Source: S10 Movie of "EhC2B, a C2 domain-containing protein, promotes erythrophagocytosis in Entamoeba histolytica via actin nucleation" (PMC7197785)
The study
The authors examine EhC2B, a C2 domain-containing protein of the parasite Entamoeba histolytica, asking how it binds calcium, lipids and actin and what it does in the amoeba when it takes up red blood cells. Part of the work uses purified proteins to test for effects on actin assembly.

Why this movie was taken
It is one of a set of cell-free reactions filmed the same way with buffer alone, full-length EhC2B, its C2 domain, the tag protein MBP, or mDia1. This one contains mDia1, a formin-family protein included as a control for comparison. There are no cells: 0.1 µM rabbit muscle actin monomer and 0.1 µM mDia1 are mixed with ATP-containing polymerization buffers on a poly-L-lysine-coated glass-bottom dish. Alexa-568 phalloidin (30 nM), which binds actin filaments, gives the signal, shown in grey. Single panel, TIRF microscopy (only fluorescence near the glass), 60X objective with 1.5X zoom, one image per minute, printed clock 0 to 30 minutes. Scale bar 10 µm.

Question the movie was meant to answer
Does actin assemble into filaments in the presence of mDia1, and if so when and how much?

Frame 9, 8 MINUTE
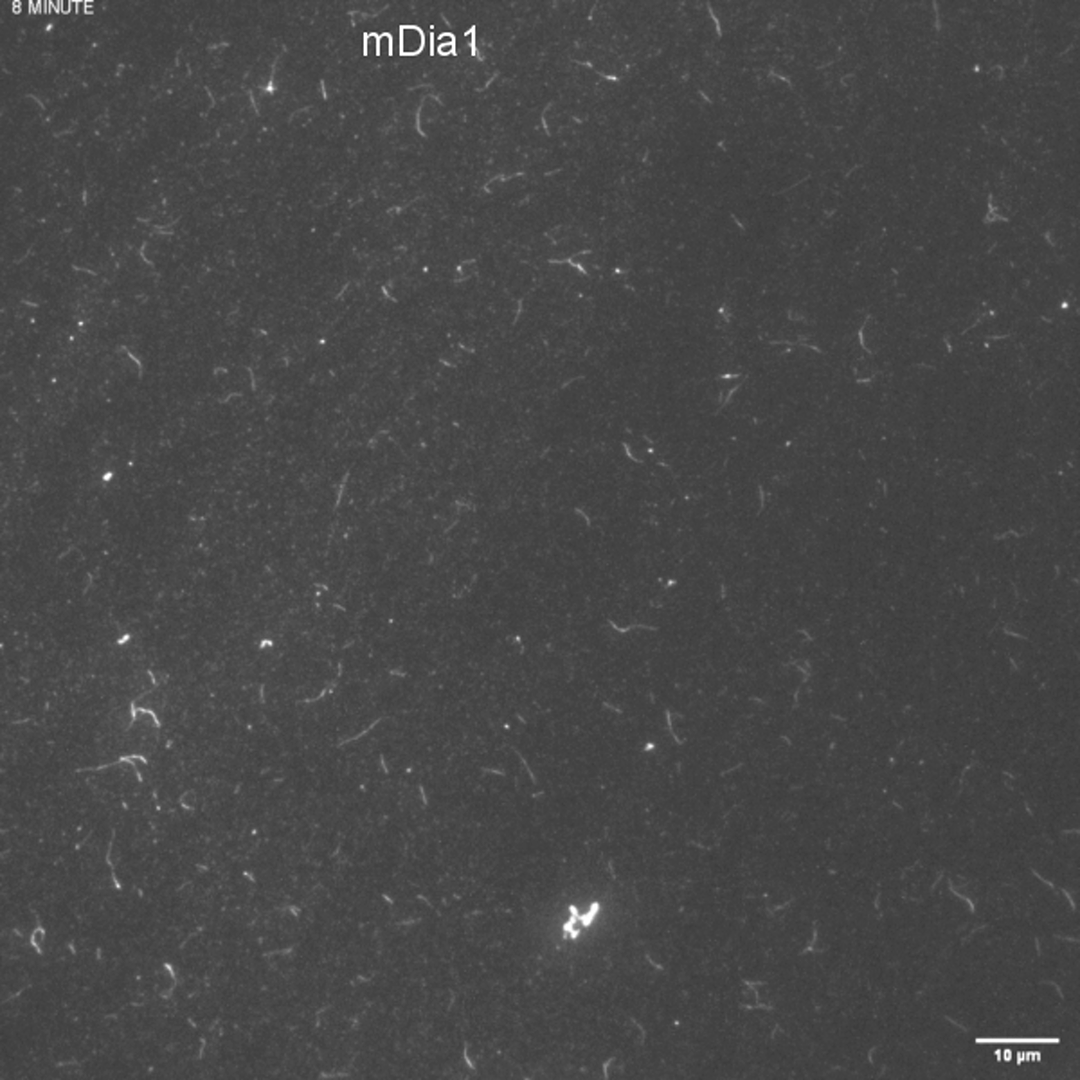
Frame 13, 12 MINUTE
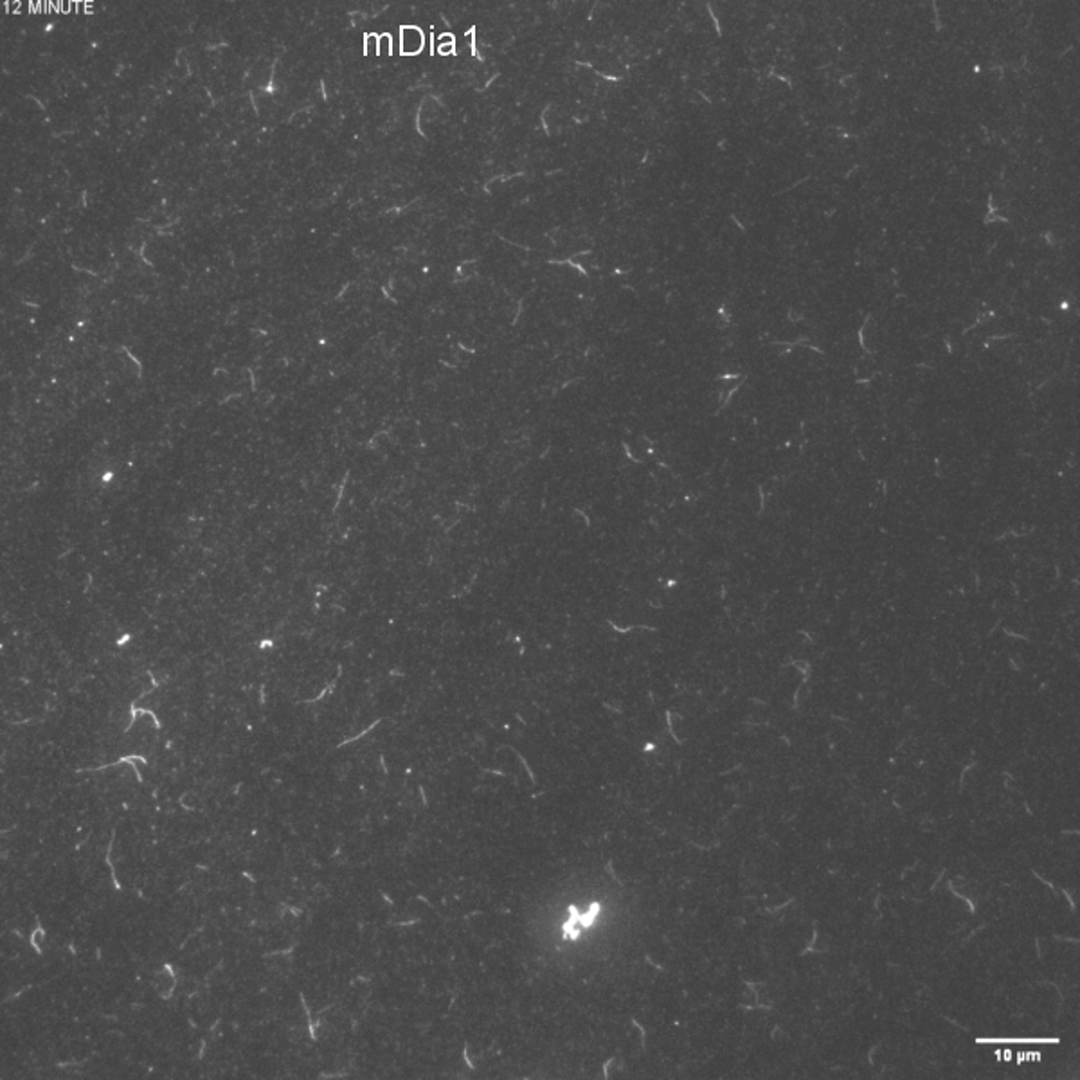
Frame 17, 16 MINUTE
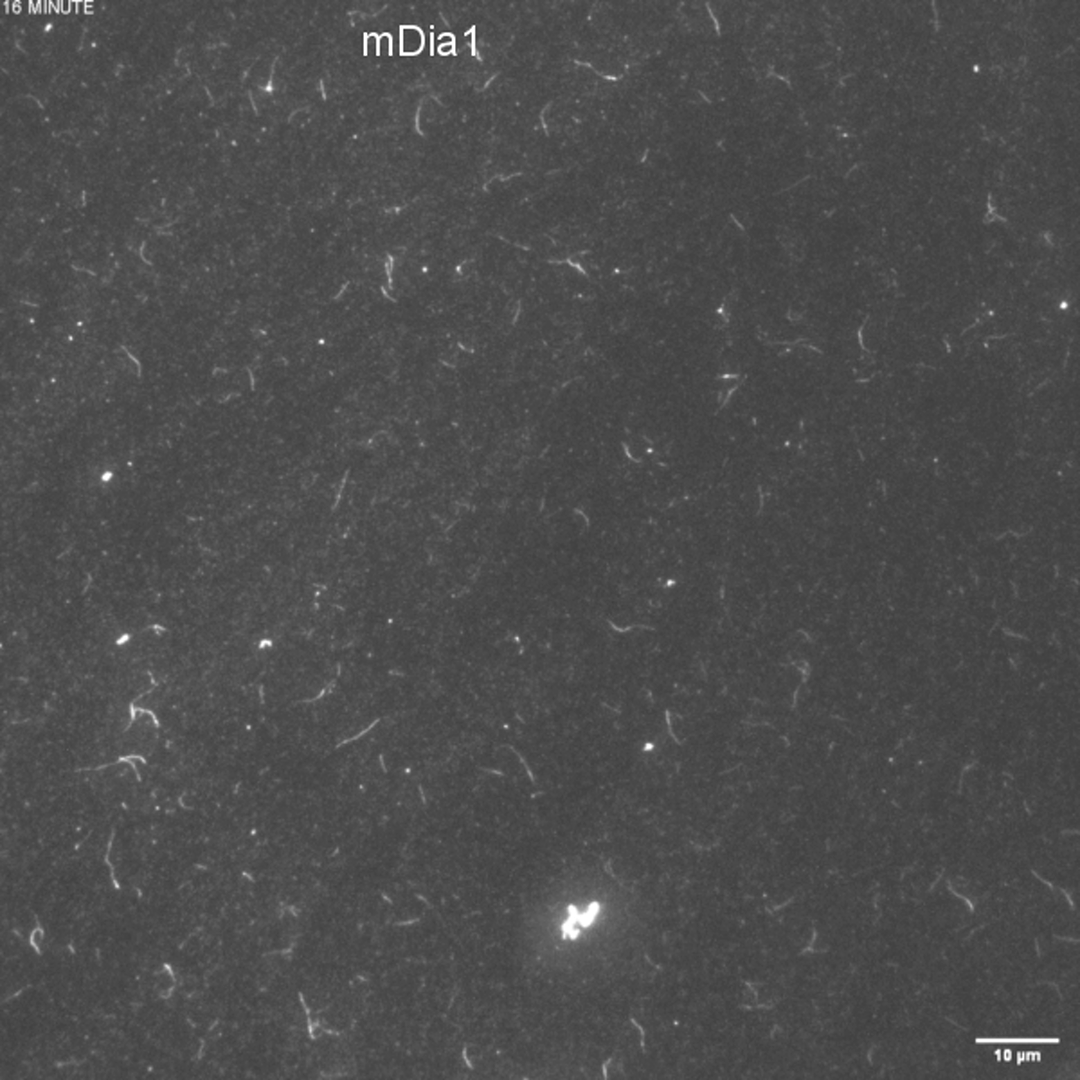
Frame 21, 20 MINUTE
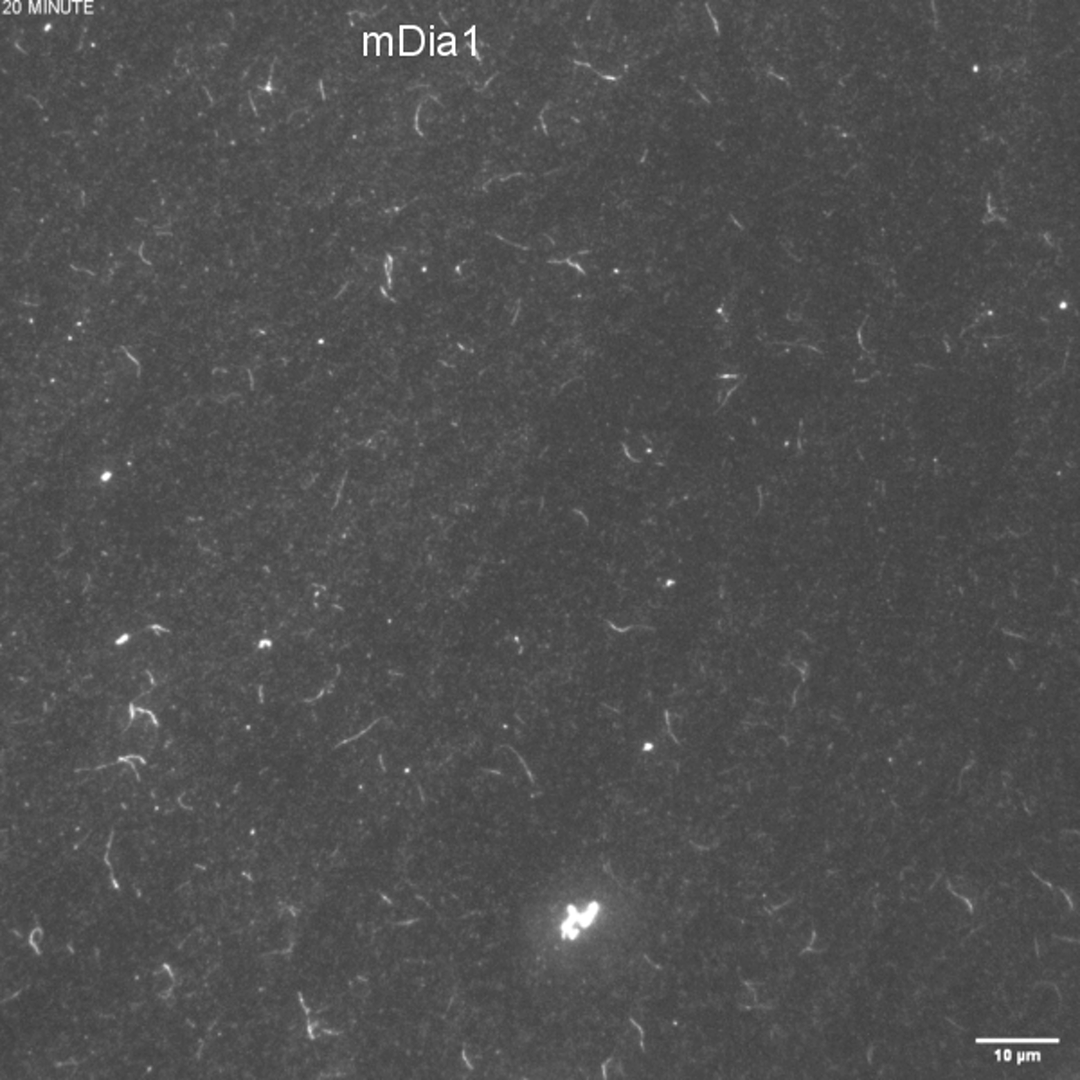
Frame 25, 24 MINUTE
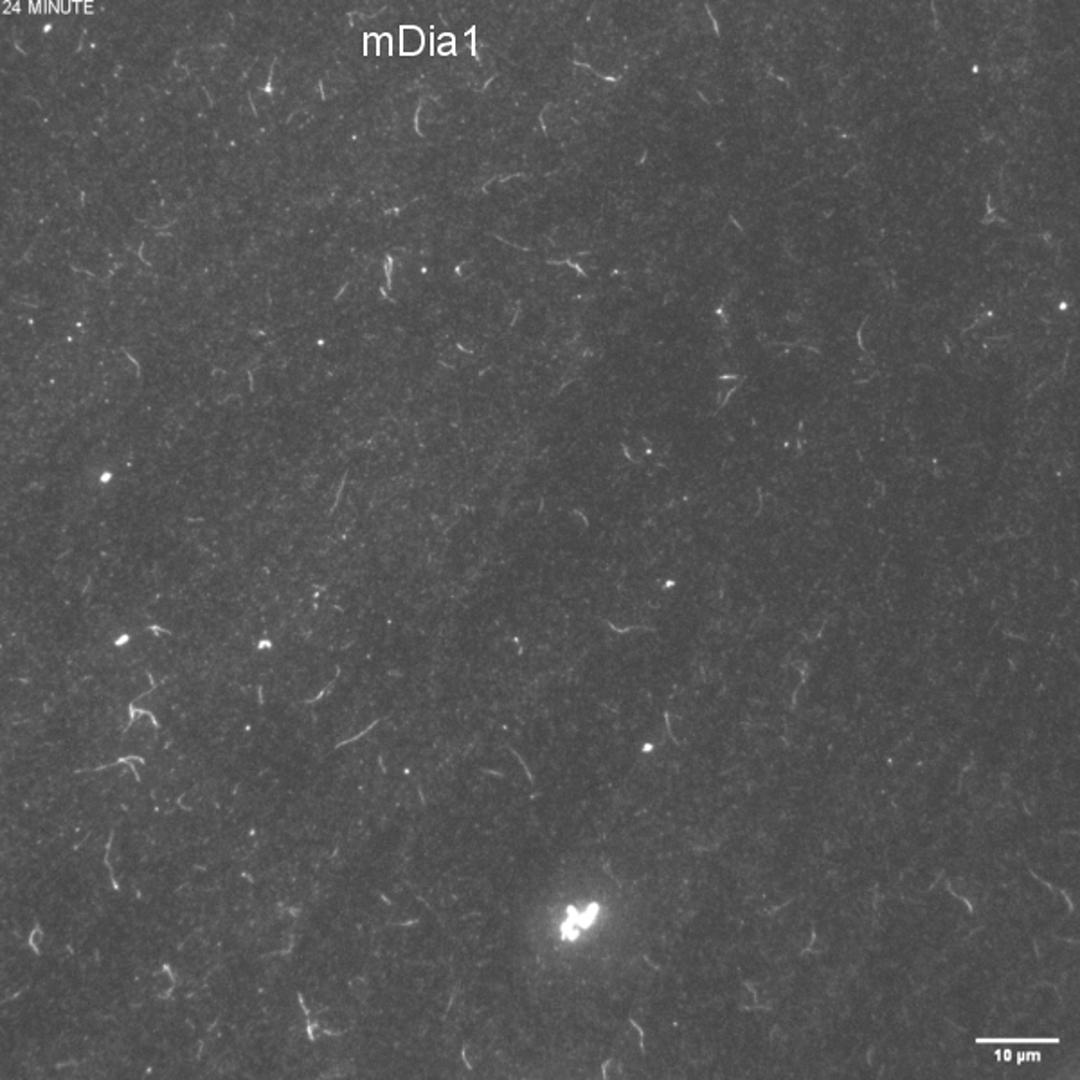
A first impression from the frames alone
A second, late population of specks and haze keeps building after filaments stop changing. Resolved filaments hold their length and brightness from about minute 12, yet grain and faint specks between them increase to minute 30. If the phalloidin were used up or the reaction were over, both signals should level off together, so some dye still seems available while the resolved filaments are near their labelling limit. mDia1 equals actin in concentration (0.1 µM each), so many nuclei with little actin each could leave a population of very short filaments that a filament count would miss. Dye adsorption and a drifting illumination pattern are real alternatives.

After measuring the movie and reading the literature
Formin reaction keeps building speckle after filaments stop
In the one reaction filmed with the formin mDia1, and in none of four matching reactions, a fixed carpet of faint specks and glow builds up across the glass for 30 minutes, long after the visible actin filaments stop changing; whether the specks are actin is untested.

What is untested comes first: the paper has one mDia1 movie, and none with mDia1 and phalloidin but no actin. The cause of what follows therefore remains open.

The movie asked whether actin forms filaments with mDia1. It does, and the visible ones are essentially finished by minute 12: median contrast of 98 filaments is 14.1 then and 13.1 at minute 30, with total length nearly flat. Between them the glass keeps changing. Grain that persists from frame to frame rises more than 1.5-fold after minute 12 in 97 of 99 tiles, and haze rises in 99 of 99. In buffer, EhC2B, its C2 domain and MBP the grain counts are 24, 4, 1 and 12 of 99, and the haze counts 6, 0, 0 and 0. So the effect belongs to this reaction, although buffer has a weak patchy version.

It is in the specimen. The grain drifts with the filaments, focus is stable, and filaments under the same light do not brighten in any strip of the field. The first reader's description needs two corrections. The grain is not a late second wave: it starts at minute 1 and rises in a straight line, and only haze starts near minute 8. The increase is uniform, not strongest at left and top.

A further difference emerged. In the other four movies, 137 of 167 new spots appear in one step, as filaments landing on glass should. With mDia1 only 10 of 383 do; the rest brighten gradually over many minutes. This argues against a rain of individually visible short filaments, and for growth in place, many tiny additions, or slow binding of dye to something already there.

I put tiny mDia1-made actin assemblies at about 45%. Formin equal to actin should divide the actin among many nuclei; mDia1 has been kept sub-nanomolar elsewhere to avoid excessive filaments (PMC4660045), and the paper's bulk signal is still rising at 10 min. Slow binding of phalloidin to mDia1 aggregates on poly-lysine is about 35%, since gradual fixed brightening suits it equally well. A fault of this dish is about 10%. The reader's inference that dye remains available is reasonable; that the specks are very short filaments is not shown.

The paper does not report it in the passages read, and its stills stop at 10 min. If the specks are actin, filament counts understate formin activity; if they are not, late background in this assay should not be read as actin. mDia1 plus phalloidin without actin would decide.

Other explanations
1. Dye (or actin) slowly binding mDia1 protein or aggregates stuck to the glass; about 0.35. For: gradual, linear, uniform brightening at fixed spots; a bright cluster keeps gaining saturated pixels (606 to 1262 in the frame, overlay text included). Against: no such rise with MBP, EhC2B or EhC2B121, but these do not stand in for mDia1. Not excluded; needs the no-actin control.
2. Fault of this one dish (coating, drying, debris); about 0.1. Only a second mDia1 dish could exclude it. Concentrating dye by evaporation would not itself give specimen-fixed grain.
3. Phalloidin adsorbing to glass regardless of mDia1; about 0.05. Against: field-wide rise absent in 4 of 4 others. For: weak patchy grain rise in buffer (24/99 tiles).
4. Illumination, focus, camera or display change; about 0.05. Against: checks. For: background pattern correlation with minute 4 falls to 0.77 by minute 29, so changing TIRF angle may contribute to haze, though not to the grain.
Not exclusive of the above: bleaching may hide slow filament growth; contrast ratio 30/12 is 0.87 with EhC2B and 0.68 with EhC2B121.

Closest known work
Nearest opened: PMC4660045, single-molecule TIRF of mDia1 nucleating directly labelled actin, with formin kept sub-nanomolar to avoid excessive filaments. Same: mDia1 nucleates many filaments. Left as new: at 0.1 uM, a gradual, field-wide carpet between arrested filaments, if it is actin at all. 
PMC12305204 (opened): uneven labelling by substoichiometric fluorescent phalloidin; BSA used against nonspecific binding of actin or dye to glass. Same dye class and sticky surface; preformed filaments, no formin. 
PMC9816646 (opened): EM of mDia1 with sonicated filaments; reports that a high density of short formin-bound filaments is difficult to obtain, a caution against my reading. 
Not opened, abstracts only: PMC3302767 (Plasmodium formin), PMC9432825 (actin oligomers by mass photometry). Ten searches found no report of this carpet; they match titles and abstracts only.

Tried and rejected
Low-threshold speck counts: not trusted late because negative extrema rise too. Camera pattern: rejected by co-drift. Focus: rejected. Landing of whole specks: rejected for most new spots, 10/383 single-step against 137/167 in the other movies; this replaces an earlier test whose within-movie landing control had failed (median 0.33). Separate late wave of grain: rejected, slope constant. Left/upper concentration of the increase: rejected. Persistent-to-temporal variance ratio also rises in the controls (buffer 0.44 to 1.98, EhC2B 1.22 to 3.89, minutes 4 to 30), partly from falling noise; after minute 12 it rises 2.0-fold with mDia1 and 1.1- to 1.65-fold elsewhere, so this measure separates the movies less sharply than the tile counts. Haze/filament brightness ratio (14.1 against 0.40 million counts) was dropped as evidence: it assumes that all haze is bound dye.

